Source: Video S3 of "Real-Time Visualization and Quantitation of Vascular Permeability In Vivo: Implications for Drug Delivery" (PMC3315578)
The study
The authors grow human tumor xenografts on the chorioallantoic membrane (CAM), a thin vascular membrane, of shell-less chicken embryos, inject fluorescent tracers into a vein and film their distribution by epifluorescence microscopy.

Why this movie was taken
It follows two co-injected dextrans in a CAM bearing an MDA-MB435 (described as breast carcinoma) tumor; no added permeability drug is mentioned. Green: 2000 kDa FITC-dextran, intended to outline the vessel framework. Red: 158 kDa TRITC-dextran, close in size to an antibody. Top row green, bottom row red. Left column raw; right column normalized, apparently by subtracting the first time point, so it starts black. Images are stitched mosaics of maximum projections. Time 0 is about 5 min after injection; frames about 15 min apart; printed clock runs from 0 to 3 h 44 min. No scale bar.

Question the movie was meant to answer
How does each dextran's distribution change over time, in the tumor and in the surrounding tissue?

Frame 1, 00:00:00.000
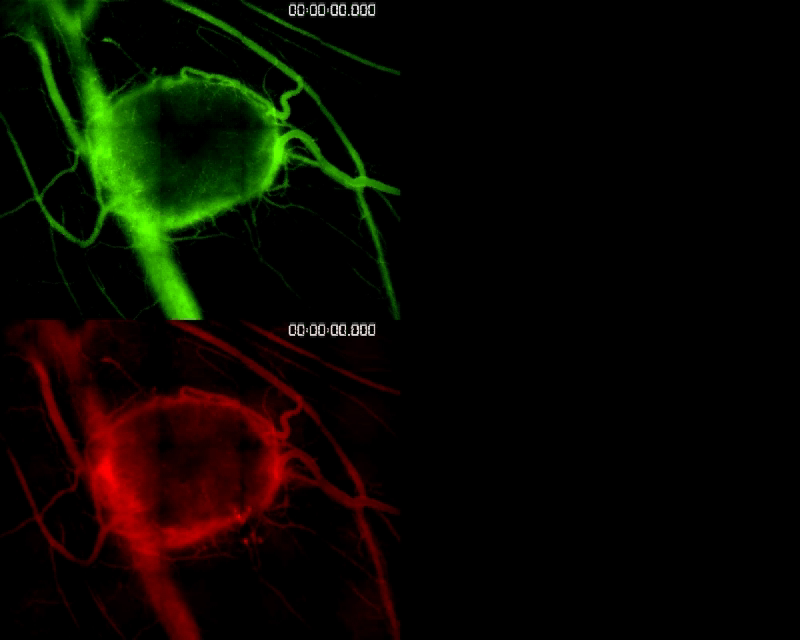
A human tumor xenograft sits in the chick chorioallantoic membrane and draws its blood supply from the host's vessels. A wide vessel runs along one flank, while smaller, tortuous branches converge on the opposite edge and fine twigs reach the margin, probably recruited or remodelled by the tumor. Healthy vessel walls hold back large polymers. Tumor endothelium is often known to have loose junctions and gaps, so macromolecules can escape into the interstitium, where they spread slowly by diffusion and weak convection. The two dextrans test how far that barrier discriminates by size: the 2000 kDa tracer should stay in the blood, while the antibody-sized 158 kDa tracer may leak.

About five minutes after injection, both tracers fill the same vessels, so the blood supply is open and the tissue between host vessels is nearly dark. The tumor is supplied mainly at its rim; its core is dim, consistent with sparse perfusion, though depth could also hide vessels. The 158 kDa dextran already looks hazier inside the tumor and brighter at its rim than in most host vessels, which hints at early leakage, but densely packed capillaries could look similar. The baseline-subtracted panels are blank by construction, so only later accumulation or loss can separate these.

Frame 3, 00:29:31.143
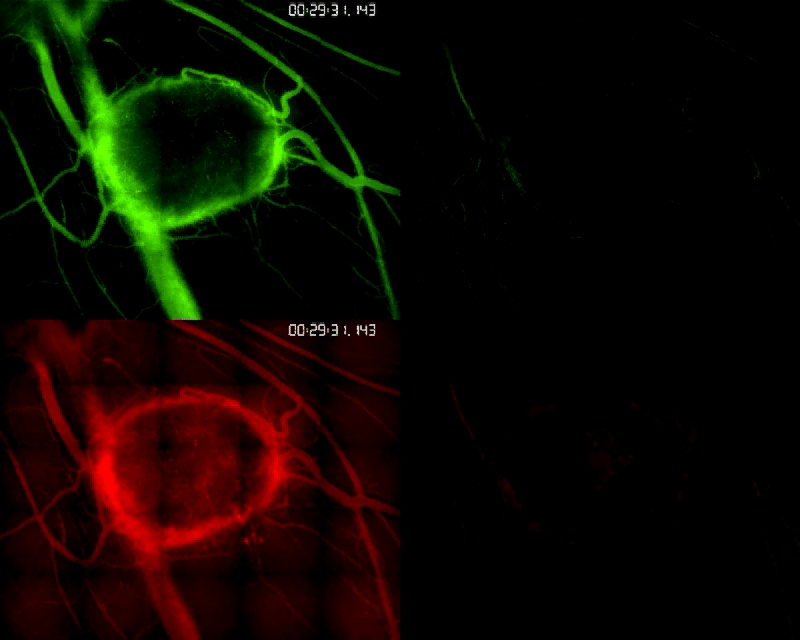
The 158 kDa dextran is probably leaving the blood at two scales, inside the tumor and across the surrounding membrane, while the 2000 kDa dextran is largely held back. Over half an hour the smaller tracer roughly doubles in the tumor's center, as patchy haze, and brightens along the rim. The larger tracer stays bright in the host vessels, but its signal inside the tumor fades, so extra blood filling alone would not easily explain the divergence. The rise is patchy, as expected if polymer seeps through scattered leaky sites and then diffuses through dense matrix.

Tissue between host vessels, nearly dark at the start in both channels, also gains 158 kDa signal, by a little under half as much as the tumor's center, with no visible 2000 kDa gain. Stronger illumination should brighten the host vessels most, yet they stand out slightly less from their surroundings, so slow leakage from host vessels is the better reading; tiling still distorts its pattern. The baseline-subtracted panel shows only the strongest gains, faint patches in the tumor, and hides this broad one.

The thin gains along one host vessel appear for both tracers, so they more likely reflect slight vessel movement than escape. The flank-side tumor edge sharpens for both, so a focus shift may explain part of the internal change.

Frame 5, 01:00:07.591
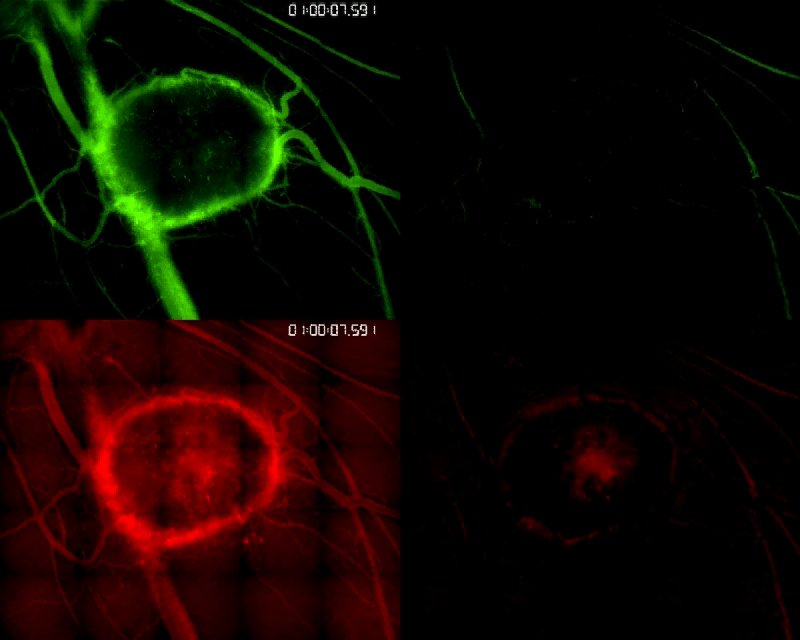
The tumor is now accumulating the 158 kDa dextran at two sites, a central patch and a thin rim, while the blood begins to lose it. The patch, faint at half an hour, brightens and widens steadily in the baseline-subtracted panel, while the 2000 kDa dextran shows no matching gain and its haze between rim and center keeps fading. That divergence strengthens the case for size-selective leakage over extra blood filling or refocusing alone.

The tissue between rim and center gains little, so the central tracer probably did not diffuse inward from the rim, which should fill that zone first. More likely, leaky vessels in or beneath the center release it locally. In related CAM work, MDA-MB-435 tumors form a well-vascularized periphery around a poorly vascularized necrotic core (PMC4625159); a necrotic core could let tracer from a few leaky vessels pool, though nothing here marks necrosis. Small 2000 kDa-positive spots there could be such vessels.

Host vessels now stand out from the tissue about a quarter less in the 158 kDa channel than at half an hour, and the tissue between them has brightened further. Tracer is probably passing from blood into the membrane as well as the tumor. Thin lines along outlying host vessels, shared by both tracers, and part of the rim gain near the flank vessel more likely reflect displacement or focus.

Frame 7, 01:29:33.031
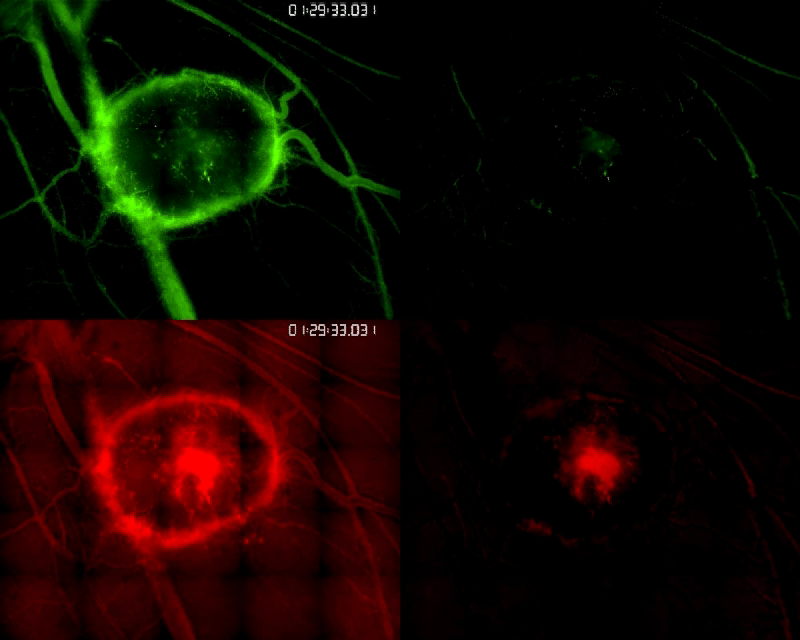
The tumor's center now traps both dextrans. The 158 kDa patch brightens steadily through the half hour and widens too, its faint outline enclosing about half again as much area, so leaky central vessels probably supply tracer while it also spreads through the matrix. Poor drainage, known in many tumors, could add to this. Its brightest part now looks saturated, so further gain there may be hidden.

The 2000 kDa dextran, whose internal signal had been fading, now gains bright spots and then a haze within the same patch, which climbs to nearly two thirds of the host vessels' brightness. This overlap suggests that some central openings pass even the larger polymer, making the barrier's size selectivity relative rather than absolute. Refilled vessels, sharper focus or spillover from the intense TRITC signal could contribute.

Meanwhile, the host vessels stand out from the tissue about a third less in the 158 kDa channel, and the rim dims slightly. The 2000 kDa dextran also dims in host vessels, but only by about a sixth. The smaller tracer is probably being depleted from the blood faster, so central brightening reflects retention in tissue rather than more tracer in circulation. Tissue between host vessels keeps a modest further gain.

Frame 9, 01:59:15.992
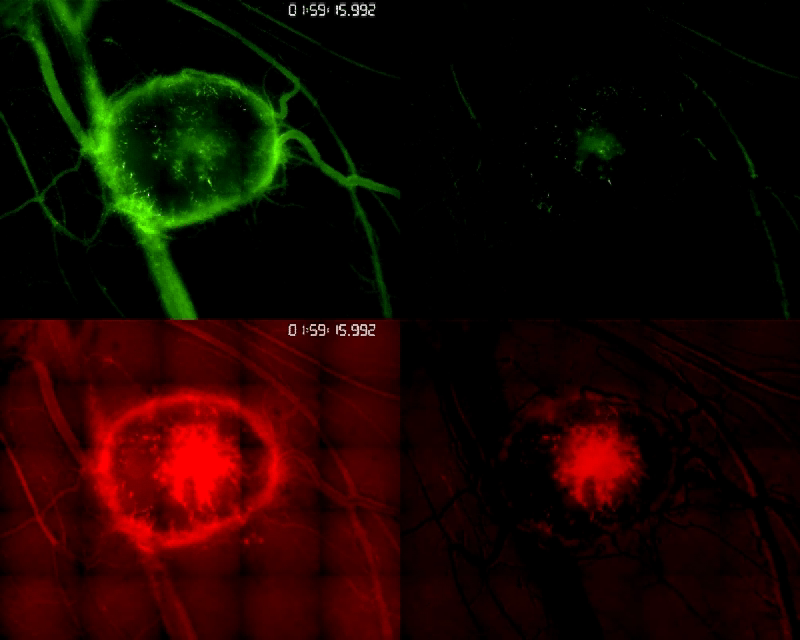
The tumor's center keeps taking up the 158 kDa dextran while the blood loses it. The central patch spreads outward with a spiky edge, somewhat faster than in the previous half hour, although saturation can exaggerate its spread. The spikes suggest that tracer follows preferred paths, perhaps leaky vessel branches or gaps between tumor cell nests; a dark notch persists where tissue may exclude it or lack a nearby source.

Many host vessels, including the wide flank vessel, now appear as dark tracks against gained surroundings in the subtracted 158 kDa panel: the vessels contribute less tracer while the tissue between them holds more. That tissue brightens almost equally at the dim tile borders and the bright tile centers, which argues for tracer spread through the membrane rather than brighter illumination. The tumor rim does not follow the vessels down. One gain beside the flank vessel fades, but the rim as a whole keeps its brightness, and another stretch near that vessel brightens without a matching 2000 kDa gain. The rim therefore probably holds escaped tracer as well as blood.

The 2000 kDa dextran still fills the larger host vessels. Its central haze strengthens and more bright specks appear through the tumor, possibly small leakage pools, sluggish vessels or cells that have taken up tracer.

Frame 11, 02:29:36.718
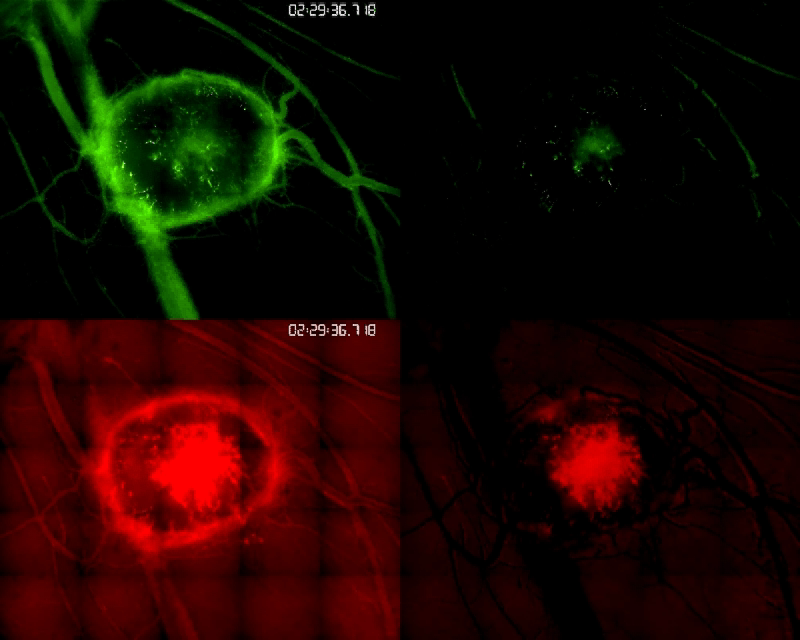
The 158 kDa dextran is still escaping or spreading within the tumor's center, filling gaps in the tissue it had bypassed. The central patch widens modestly, mostly toward the flank vessel, more slowly than in the previous half hour, and its spikes thicken. The dark notch fills gradually from its edges but stays dimmer than the tissue beside it. That weakens the idea that the notch excludes tracer. It more likely lay farther from a source and is filling by slow diffusion, though spillover of light from its bright sides could contribute.

The stretch of rim near the flank vessel gains more 158 kDa signal, again without a matching 2000 kDa gain, so it probably leaks and retains tracer locally.

Host vessels stand out still less from the tissue in the 158 kDa channel, and the tissue between them gains slightly, while the 2000 kDa dextran still outlines the vessels. This fits preferential loss of the smaller tracer from blood into tissue. The central 2000 kDa haze strengthens slightly, and only a few more specks appear, so escape of the larger polymer continues slowly at most.

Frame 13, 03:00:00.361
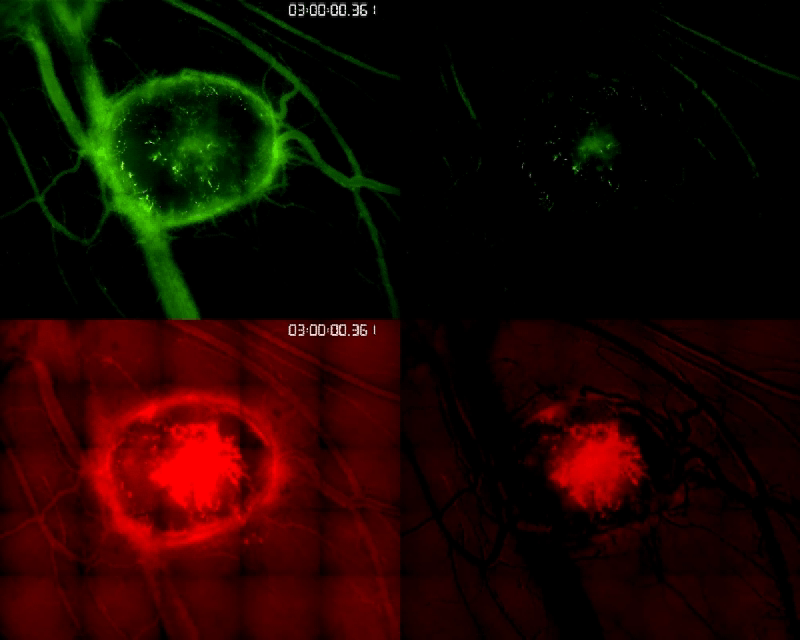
The tumor's central uptake of 158 kDa dextran has nearly reached a plateau. The patch keeps almost the same outline and its spikes barely advance, so new escape is probably small, or roughly balanced by drainage, now that the blood holds less tracer to drive it. Saturation could still hide some gain in the middle. Along the patch's edge, small dark-centered rings stand out more clearly, perhaps tracer in the matrix around tumor cell nests, though sharper focus could also reveal them.

The rim stretch near the flank vessel keeps its 158 kDa gain, which becomes slightly brighter at its peak, while a smaller gain farther along that vessel fades a little. This supports local retention at the first site. The tissue between host vessels neither gains nor loses 158 kDa signal over the half hour, so the membrane has leveled off along with the tumor's center. A shared plateau is what a depleted blood supply would produce.

The 2000 kDa dextran still outlines the host vessels, though it dims slowly there. Its central haze, after rising a little, slips back by the end, and its specks hardly change, so the larger polymer's net escape has also stopped growing.

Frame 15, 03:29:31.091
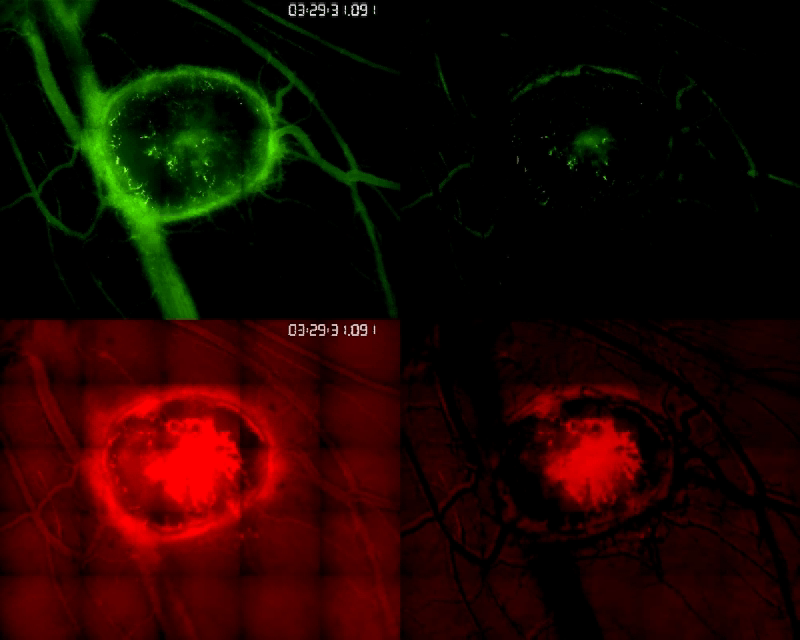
The tumor's central 158 kDa pool stays close to its plateau: the patch grows only slightly and its spikes hardly advance, although saturation still hides the middle. With host vessels now standing out little from the tissue, the matrix probably mostly holds what escaped earlier. The small dark-centered rings persist, which favors stable structures such as tumor cell nests over a passing change of focus.

The tumor and much of the membrane shift by about three percent of the tumor's width early in the interval, perhaps through embryo movement or stage drift, and stay displaced. The new arc of gain along the rim and the thin gains along host vessels appear for both dextrans, so they mainly reflect this displacement rather than fresh leakage. The broader 158 kDa haze outside the rim ends at straight tile borders, so it cannot be taken as outward spread. The bright 158 kDa stretch of rim near the flank vessel moves with the tumor and brightens further while the 2000 kDa signal there stays level, so tracer is probably retained locally and still slowly accumulating.

The 2000 kDa dextran still fills the host vessels, and its central haze declines only slightly, in step with them.

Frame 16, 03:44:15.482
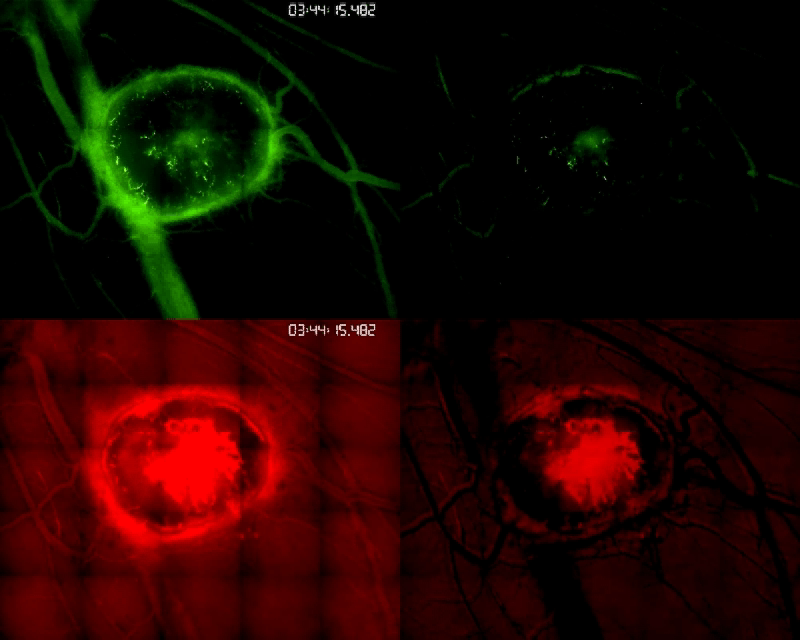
The tumor and its vessels barely change over these last fifteen minutes. The central 158 kDa pool keeps its outline, spikes and dark-centered rings, so tracer that escaped earlier is held in the tissue with little visible spread or washout, though saturation could hide small changes in the middle. The 158 kDa signal rises a little everywhere, host vessels included, so that gain is more likely a change in exposure or focus than fresh leakage. Host vessels stay dark in the subtracted 158 kDa panel, as expected if the blood is depleted of that dextran, while the 2000 kDa dextran still fills them. The larger tracer's central haze dims slightly, in step with the vessels. A few of its specks near the flank-side edge fade while others near the center stand out, which fits small focus or position changes better than new leakage. Its gain along the rim weakens slightly, supporting displacement as the cause.

Over the whole movie, host vessels lose about four fifths of their 158 kDa contrast against the tissue but only about two fifths of their 2000 kDa brightness. Leakage of the smaller dextran is strongest in the tumor's center, but the rim retains it and the tissue between host vessels also gains it. The barrier favors the smaller polymer without being absolute.

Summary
Host chorioallantoic vessels feed the tumor, and vessel walls determine which polymers escape. At clock 0, about five minutes after injection, both dextrans fill the host vessels and bright tumor rim while the core is dim. By 0:30 the 158 kDa dextran has roughly doubled in the tumor's center and begun to fill the tissue between host vessels; by 1:00 it forms a distinct central patch without a matching 2000 kDa gain. The patch intensifies and widens by 1:30, spreads with a spiky edge by 2:00, partly fills its gaps by 2:30 and nearly plateaus by 3:00, as does the tissue between host vessels. Meanwhile host vessels stand out less and less in the 158 kDa channel, detectably by 1:00 and by about four fifths at the end, so tissue probably retains escaped tracer as the blood runs down. The rim keeps its 158 kDa signal, so it too probably holds escaped tracer. The 2000 kDa dextran keeps outlining host vessels, dimming by about two fifths. Its central haze and specks appear from about 1:15, peak near 2:45 and then decline slightly. The barrier therefore seems size-selective rather than absolute.

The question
The movie largely answers this. In the tumor, the 158 kDa dextran accumulates centrally from 0:30 to about 3:00 and then nearly holds, while the 2000 kDa dextran shows a later, smaller central gain; the frames at 1:00, 2:00 and 3:00 show this best. In the surroundings, the 2000 kDa dextran stays in vessels with no visible gain between them, whereas the 158 kDa dextran declines in vessels and rises throughout the tissue between them, leaving dark tracks from about 1:45. Tiling distorts that gain, but brighter illumination would not brighten tissue while vessels lose contrast, and a companion movie of a PBS-treated membrane shows no such rise over three hours. The baseline-subtracted panels hide weak gains, so they understate this leakage early on. Saturation, movement and bleaching limit exact measurement, and one tumor cannot establish generality.

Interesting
First, the 158 kDa dextran pools at the center although the rim looks better supplied. In related CAM work, MDA-MB-435 tumors have a vascular periphery around a poorly vascularized necrotic core (PMC4625159), so a few leaky vessels may empty into a badly drained, necrotic space. I am confident of the pattern, less of the cause. Depth stacks with endothelial and cell-death labels, then a second tracer pulse, could separate entry from retention.

Second, the membrane's 158 kDa gain is broad and shows little decline with distance from the tumor beyond its immediate margin. Tumor signals could loosen host vessels widely, or this embryo's membrane may simply leak. I am fairly confident of the gain, less of any tumor effect; a tumor-free membrane imaged at the same settings would test it.

Third, small, sometimes elongated 2000 kDa specks increase until about 2:00 and then persist, and dark-centered rings at the 158 kDa patch's edge, visible from about 2:00, stay to the end. The specks could be sluggish vessels, leakage pools or phagocytes; the rings could be tracer around tumor cell nests or cuffs around depleted vessels. Confidence in any one is low. Labeled tumor cells, endothelium and macrophages at high resolution would distinguish them.

